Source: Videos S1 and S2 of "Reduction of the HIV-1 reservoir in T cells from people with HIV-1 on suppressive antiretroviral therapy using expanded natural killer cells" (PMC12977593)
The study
The authors grow natural killer (NK) cells from the blood of people living with HIV-1 on antiretroviral therapy, using feeder cells carrying membrane-bound IL-21. They test how these expanded NK (eNK) cells act on target cell lines and on HIV-infected CD4+ T cells in vitro.

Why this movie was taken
To watch eNK cells and target cells together live. Targets are 3C9 cells (HIV-transduced Jurkat E6.1 T cells), treated overnight with TNF-α and unlabelled (grey, transmitted light). Left panel (S1): 3C9 cells alone, negative control. Right panel (S2): 3C9 cells plus eNK cells from a person living with HIV, stained with CellTrace Violet (blue). Sytox Orange dead-cell stain (red) is in both panels. The on-screen label gives a 1:10 NK:target ratio; the paper's text says 1:4. Cells are in a hemacytometer at 37 °C, imaged for about 45 min; each panel has a clock. Scale bar 20 µm.

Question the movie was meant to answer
How do the eNK cells and target cells behave over time, and does cell position, contact or dead-cell staining differ between the two panels?

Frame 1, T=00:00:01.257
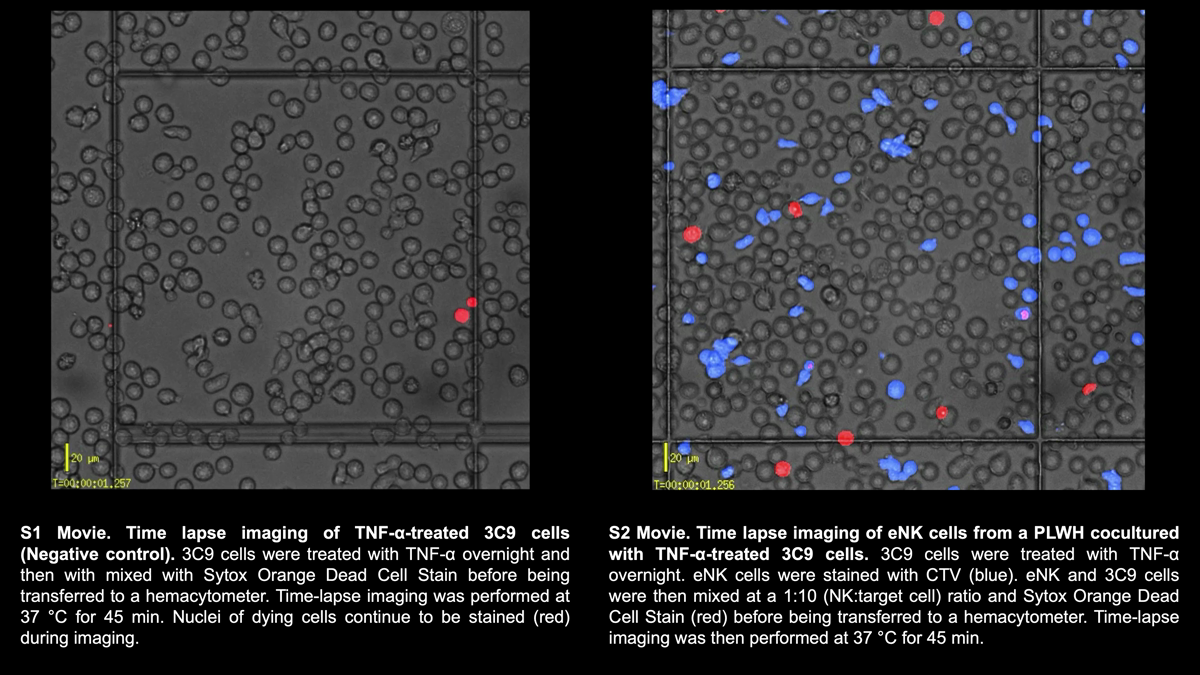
Expanded NK cells have just been mixed with their prey, 3C9 Jurkat T cells carrying HIV sequences. Overnight TNF-α activates NF-κB, which can drive the viral promoter and may also raise adhesion ligands such as ICAM-1. In other work, NK cells crawl over targets, weigh activating signals (NKG2D, natural cytotoxicity receptors) against inhibitory MHC-I signals, and, if activation wins, form a synapse and release perforin and granzymes. Sytox Orange enters only cells whose membrane has failed and binds their nucleic acid, so it marks late death, whatever the cause. The movie tests whether eNK cells find and hold targets, and whether deaths then exceed those in targets alone.

At the start, most 3C9 cells in both panels exclude Sytox and are round, though some controls are elongated or irregular. Many CTV-labelled eNK cells are already elongated or angular, as in motile lymphocytes; others are round, and several sit in clumps, some touching targets. Touching alone does not show a synapse.

The control has about two clearly dead cells and the coculture several more, including Sytox signal overlapping a couple of CTV-labelled cells, which could be dying eNK cells or adjoining corpses. The coculture is also more crowded, and these deaths predate imaging, so new Sytox uptake will be the fairer measure.

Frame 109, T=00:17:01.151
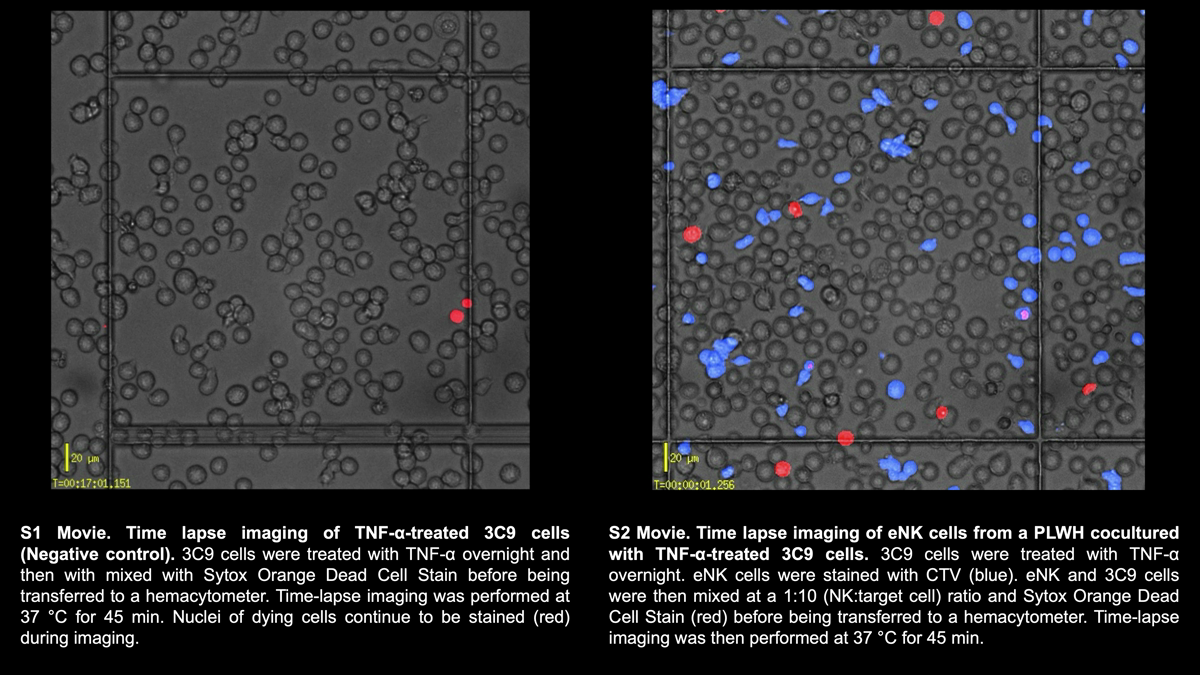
Living 3C9 cells crawl, change shape and regroup without any NK cells present. Over 17 minutes in the control, individual cells stretch, grow tails and round up again, while irregular cells gather with round neighbours into shifting clumps, notably in the upper right of the counting square. The two Sytox-positive corpses and a tiny Sytox speck by the left grid line stay put relative to the etched grid, which argues against bulk flow and for actin-driven movement. The clumping probably reflects adhesion between T cells, perhaps LFA-1 binding TNF-induced ICAM-1, but neither molecule is shown.

No new Sytox uptake appears. Several knobbly, blebbed cells were present at the start and still exclude the dye, and one more seems to form under the upper border, so some spontaneous apoptosis-like change occurs here without membrane failure. Irregular or blebbed shape therefore does not mean imminent lysis.

The coculture panel is still held at its first timepoint (its clock reads about 1 s), so its stillness says nothing about eNK behaviour. One caution on my earlier note: because targets also elongate and clump, those features alone cannot indicate NK hunting or attack.

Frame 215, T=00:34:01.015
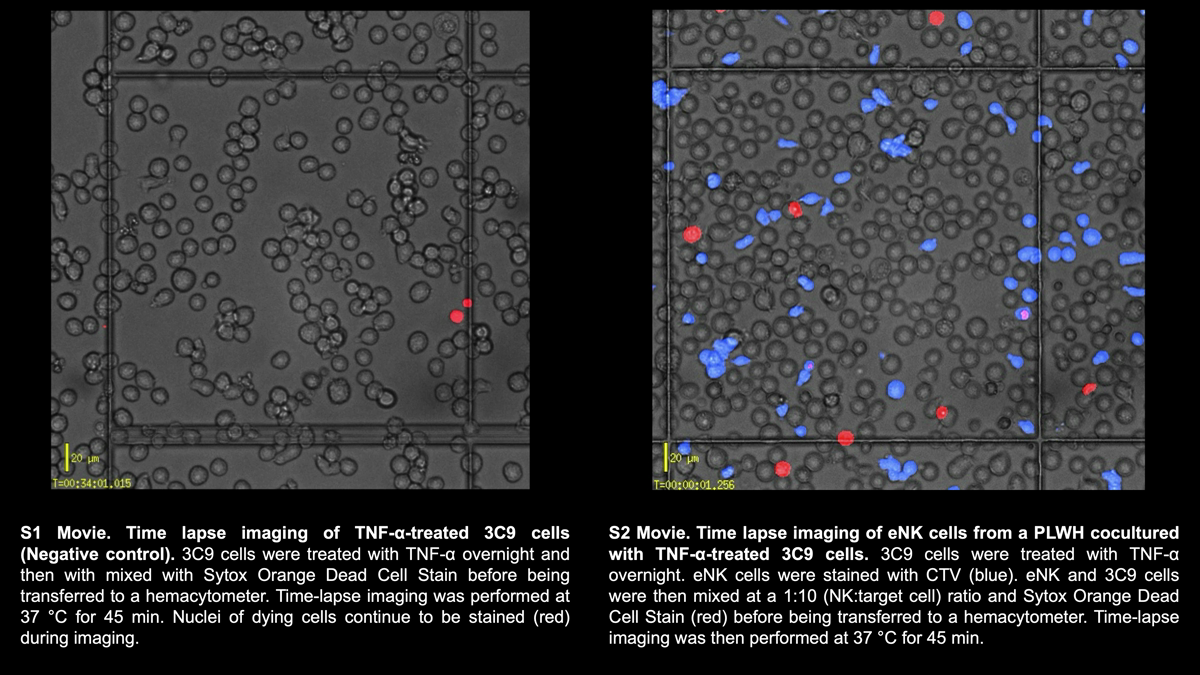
The 3C9 cells keep gathering into tighter groups by crawling and sticking to one another, still without NK cells. Irregular, tailed cells move between round neighbours, and by 34 minutes compact clumps stand in the centre and upper right of the counting square and above its top border. Some cells in the clumps look bright and overlapping, probably because they climb over each other out of focus. Contacts are only partly stable: some clumps last for minutes while others loosen and reform, as expected if motile cells collide and adhere reversibly. Seventeen minutes is too short for division to explain this.

No convincing new Sytox uptake appears, and the same two corpses remain, so clumped cells keep intact membranes. Early apoptosis without leakage cannot be excluded. This gives a low background for membrane failure over 34 minutes, although in one field only.

The coculture is still held at its first timepoint and adds no evidence about eNK cells.

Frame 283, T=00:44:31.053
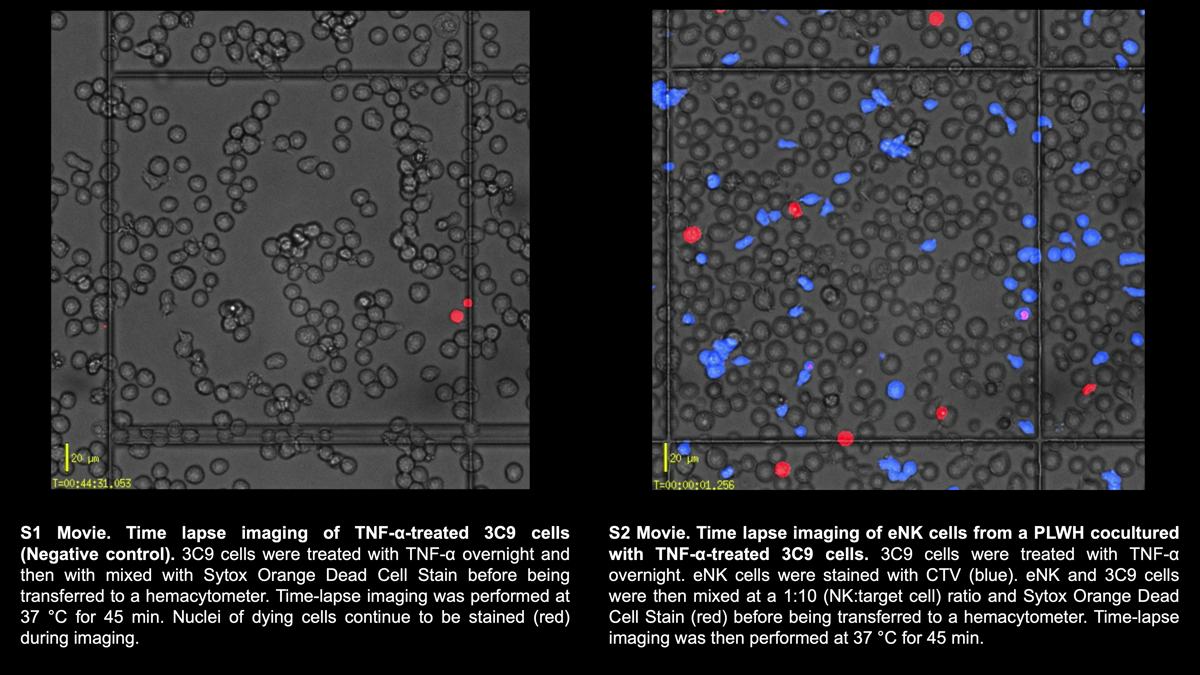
The 3C9 cells finish the control run still moving and, in places, more tightly joined. Along the right side of the counting square, the scattered clumps and neighbouring cells have lined up into a nearly continuous chain. The irregular group at lower left has drawn into a compact knot, and bright, overlapping cells now crowd the central clump. Reversible adhesion between crawling cells would probably produce this: each collision that sticks adds a neighbour, and pulling on shared contacts tightens the group. Settling or drift could help bring cells together, though the corpses hold their positions.

No clear new cell takes up Sytox, and the same two corpses remain. Over about 45 minutes, TNF-α-treated targets therefore cluster without detectable membrane failure in this field, although earlier stages of apoptosis would be missed.

The coculture is still held at its first timepoint, so eNK killing remains untested. Its denser packing will also make chance contacts commoner.

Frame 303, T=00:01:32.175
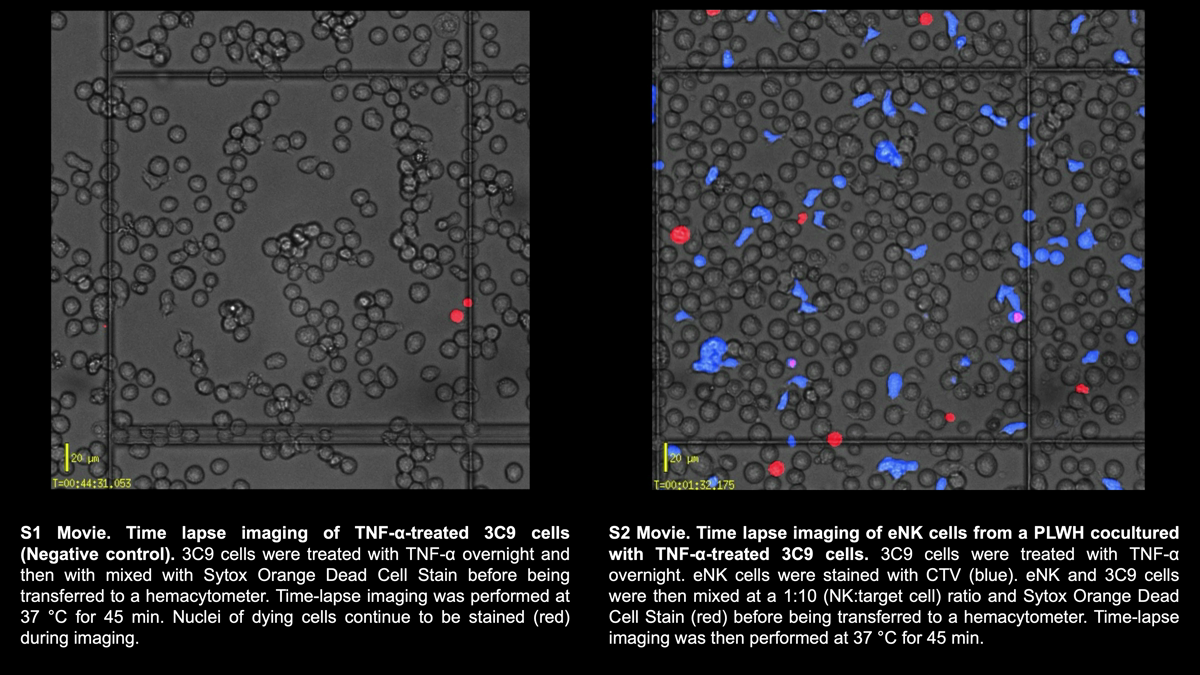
The eNK cells are now crawling and probing among the 3C9 cells, as the coculture finally runs while the control holds its last frame. Within 90 seconds many CTV-labelled cells bend, fork or stretch into new shapes, and two in the middle of the square come to touch end to end. Their targets mostly stay round and change little, so eNK cells appear the faster remodellers here. Rapid actin turnover at the leading edge probably drives this. The whole field, grid included, shifts slightly, so small displacements shared by all cells are not migration. The two largest eNK clumps look more compact, suggesting that eNK cells also adhere to one another.

An eNK cell has separated from a small body carrying both CTV and Sytox, so that signal is probably a dead eNK cell or fragment. Most Sytox signals were present at the start; one at the upper edge could have entered the field. No killing is evident yet, as expected so soon after contact.

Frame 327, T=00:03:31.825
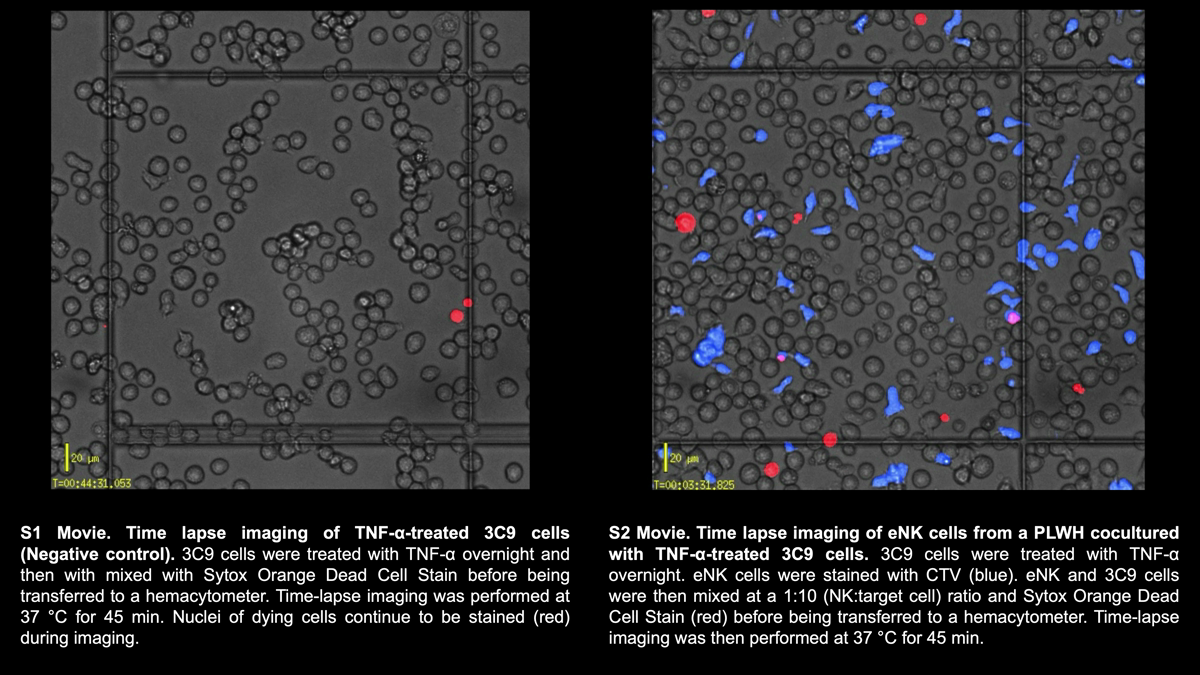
The eNK cells keep patrolling with brief contacts, and the first new Sytox signal of the coculture now appears. Two CTV-labelled cells left of the centre of the square draw close, and a small Sytox spot emerges within or against one of them, faint at first and then distinct over about a minute. Its small size and CTV overlap would fit a dying eNK cell or a fragment held by one; a target corpse lying beneath is also possible. I would not call it a kill, since no intact target was seen to be attacked there.

Other contacts prove reversible: the pair that met end to end has parted, and one eNK cell appears to leave the lower-left clump while the upper clump stretches. Such turnover probably lets eNK cells sample many neighbours. Several targets become teardrop-shaped or irregular without taking up Sytox, as controls also did. One corpse's Sytox signal broadens slightly, perhaps as its chromatin swells.

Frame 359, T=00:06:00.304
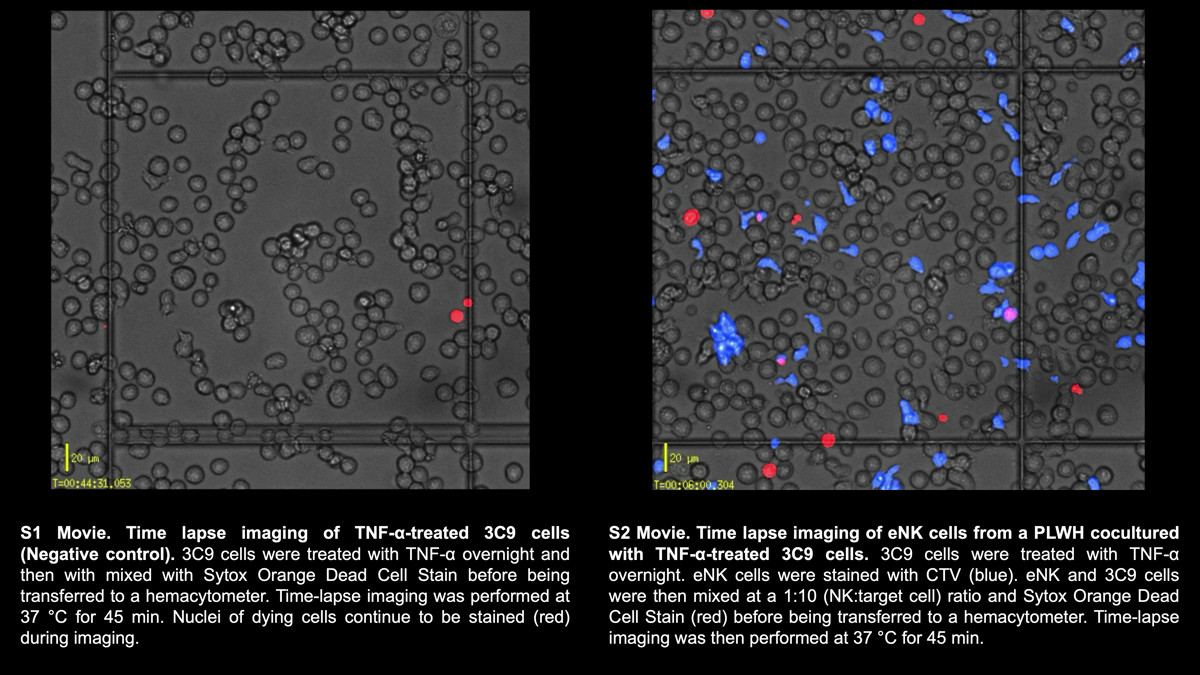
A target now collapses between eNK cells, the first sign of injury in the coculture, although it still excludes Sytox. Above the upper clump, a smooth, round, dark-rimmed 3C9 cell has eNK cells on two sides; between 4.5 and 5 minutes it turns granular, blebbed and pale. Such abrupt loss of form beside eNK cells would fit a lytic hit, with membrane failure to follow later, but no granule release is shown and control cells occasionally blebbed too.

The eNK cells meanwhile keep regrouping. The stretched upper clump resolves into two separate, rounder eNK cells, while the lower-left clump draws into a compact, lobed mass; reversible adhesion with cortical contraction would probably produce both. Several eNK cells gather beside the CTV- and Sytox-positive body at the right grid line, whose Sytox signal becomes rounder and fuller, suggesting further dye entry into an already dying cell, although focus could contribute.

Other 3C9 cells look irregular and crowd together, left of centre and beneath the separated eNK pair, as controls also did.

The large corpse whose signal I thought was broadening now looks smaller, so focus or gradual shrinkage explains it better than chromatin swelling.

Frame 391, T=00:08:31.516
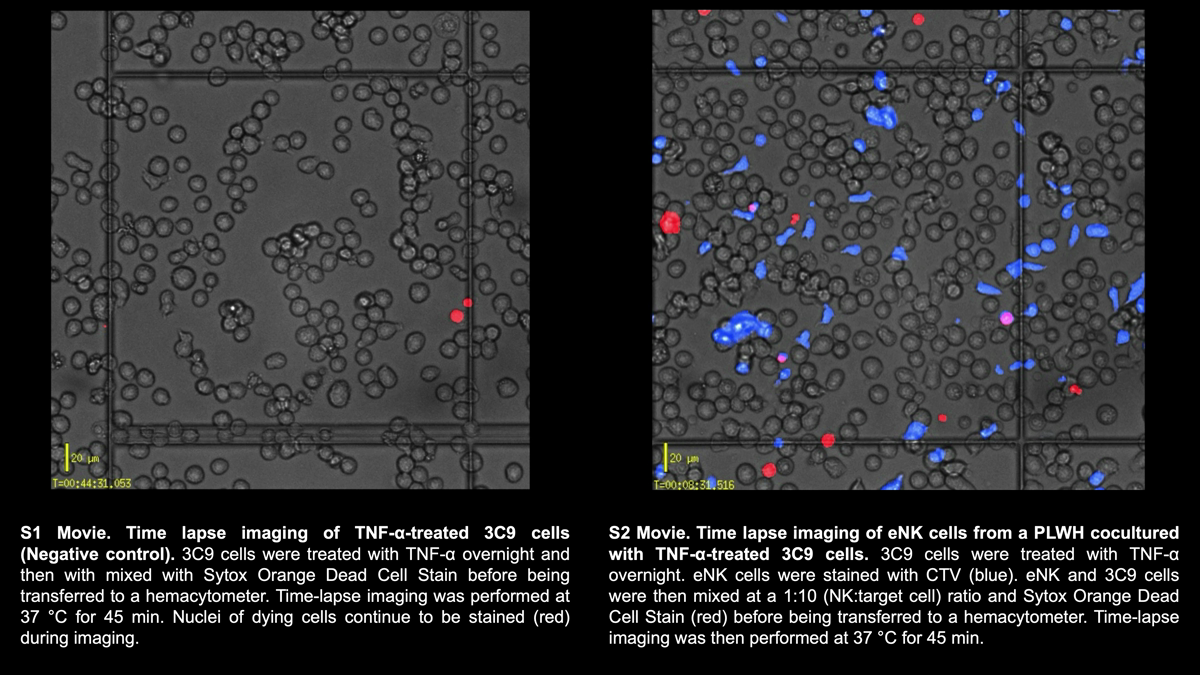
The eNK cells keep turning over contacts, with no new cell becoming Sytox-positive. One of the two recently separated eNK cells joins the group above it, and they draw into a single mass beside the collapsed target, which still excludes the dye about 3.5 minutes after it changed. Its partner stays apart against another 3C9 cell that is now pale and haloed, so a second target may be injured. The lower-left clump stretches and swings round within about a minute, probably as motile members pull on shared adhesions. In other work, activated lymphocytes cluster through LFA-1 and ICAM-1, so such clumps need not contain a target.

The eNK cells beside the double-positive body at the right grid line have moved off, leaving it round, as expected of a corpse. The small Sytox spot left of centre stays against an eNK cell that still changes shape, favouring an attached fragment or dying neighbour over death of that cell.

The large corpse at far left now spreads and shifts outward against the grid, so my suggestion of gradual shrinkage looks wrong; swelling, changing focus or pushing by neighbours could contribute.

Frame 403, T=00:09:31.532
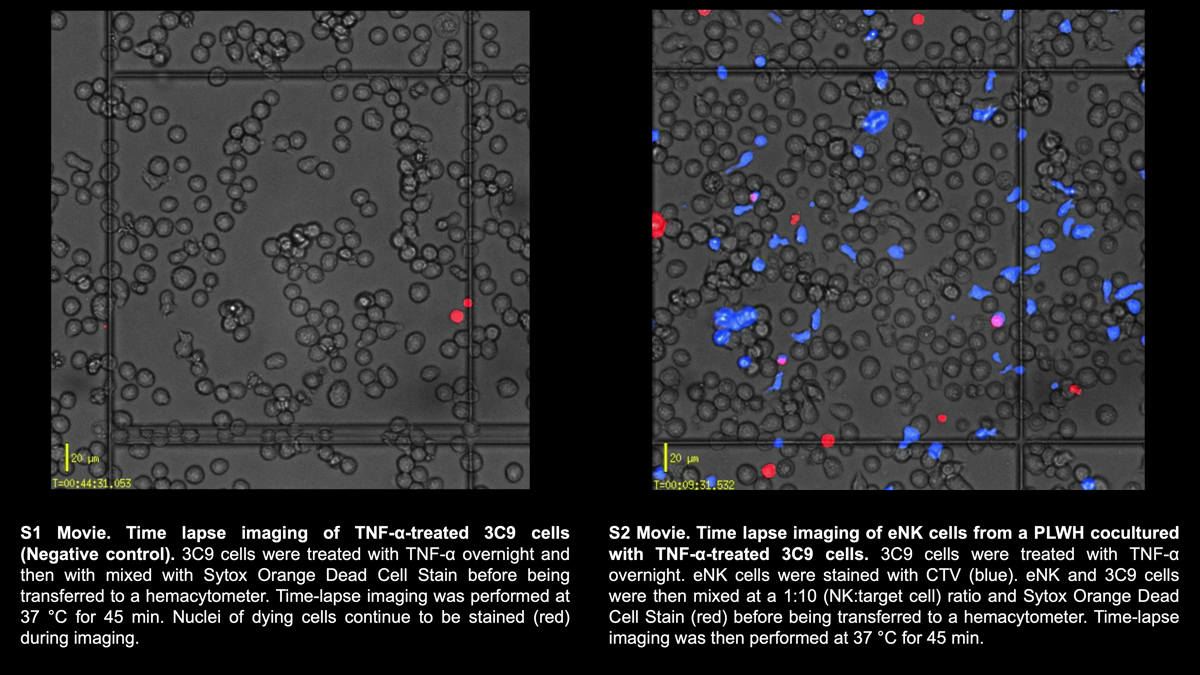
The eNK cells keep exchanging partners, and no target clearly becomes Sytox-positive. The lower-left clump shortens and becomes lobed, with one round eNK cell now distinct at its edge, while the upper clump stays tight below the collapsed target. Active crawling against reversible adhesions would probably produce this turnover. Left of centre, a rounded eNK cell stays beside one small target, which looks granular and weakly rimmed; this could be early injury.

The shape-changing eNK cell further up on that side now parts from the small Sytox spot, which keeps a scrap of CTV signal. This strengthens the reading that the spot is a dead eNK cell or fragment, not a kill of the cell beside it.

The double-positive body moves about 7 µm inward, carrying a dim, rounded CTV-labelled piece at its side. No motile eNK cell touches it at the end of the move, so the piece is probably the dead cell's own cytoplasm or a bleb. The far-left corpse moves to the field edge, which favours displacement and leaves swelling impossible to judge.

A few targets look granular or puckered without touching eNK cells, so spontaneous contraction and focus remain open.

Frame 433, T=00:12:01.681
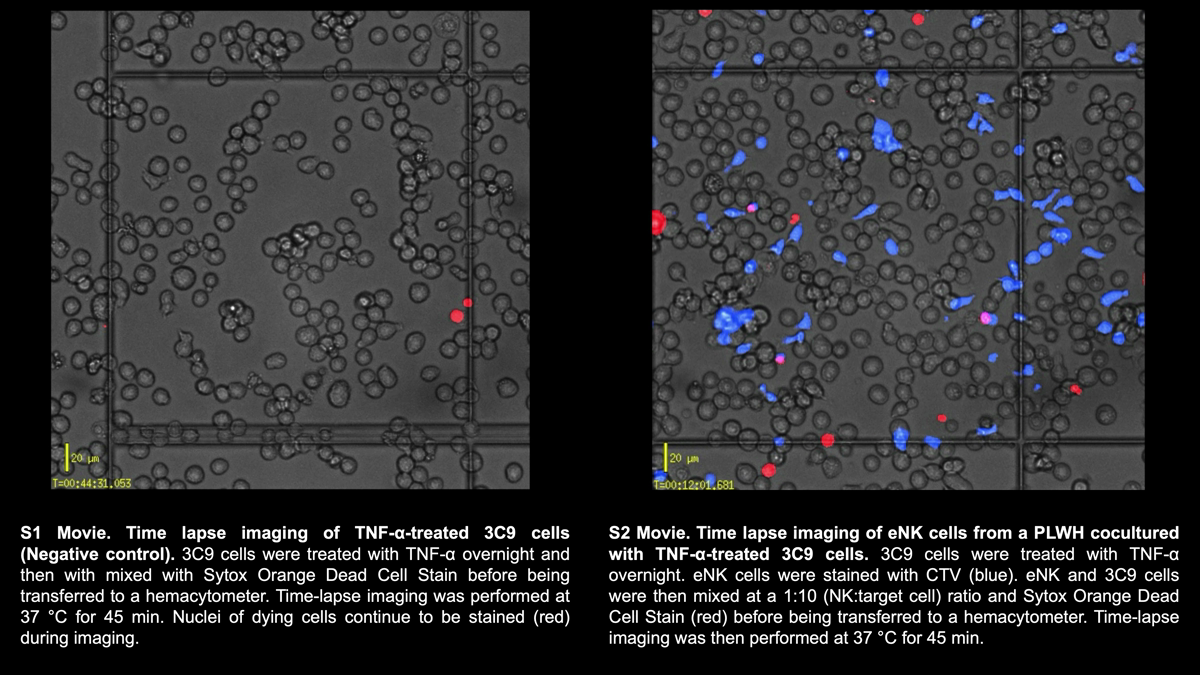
The first Sytox signals in injured targets now appear, each beside eNK cells. The target above the upper clump, which collapsed between eNK cells at about 5 minutes, takes up faint Sytox from about 10 minutes and keeps it, so some five minutes separate its change of form from visible membrane failure. Left of centre, the small target held beside a rounded eNK cell loses its dark rim, swells into a pale, granular cell and shows its first faint Sytox specks at 12 minutes. In both, close contact came before injury and injury before dye, as expected if perforin lets in ions and water before the cell fails, although no granule release is shown.

The eNK cell that had split from the upper clump rounds up among irregular, bright-edged 3C9 cells, and at the right edge several eNK cells border a similarly puckered target group. A comparable knot right of the grid line has no visible eNK cell, so puckering alone can be spontaneous. Another Sytox signal at the right edge may simply have entered the field.

Elsewhere an eNK cell reaches toward the double-positive body, then turns away. The CTV-labelled piece stays attached to that body, favouring part of the dying cell.

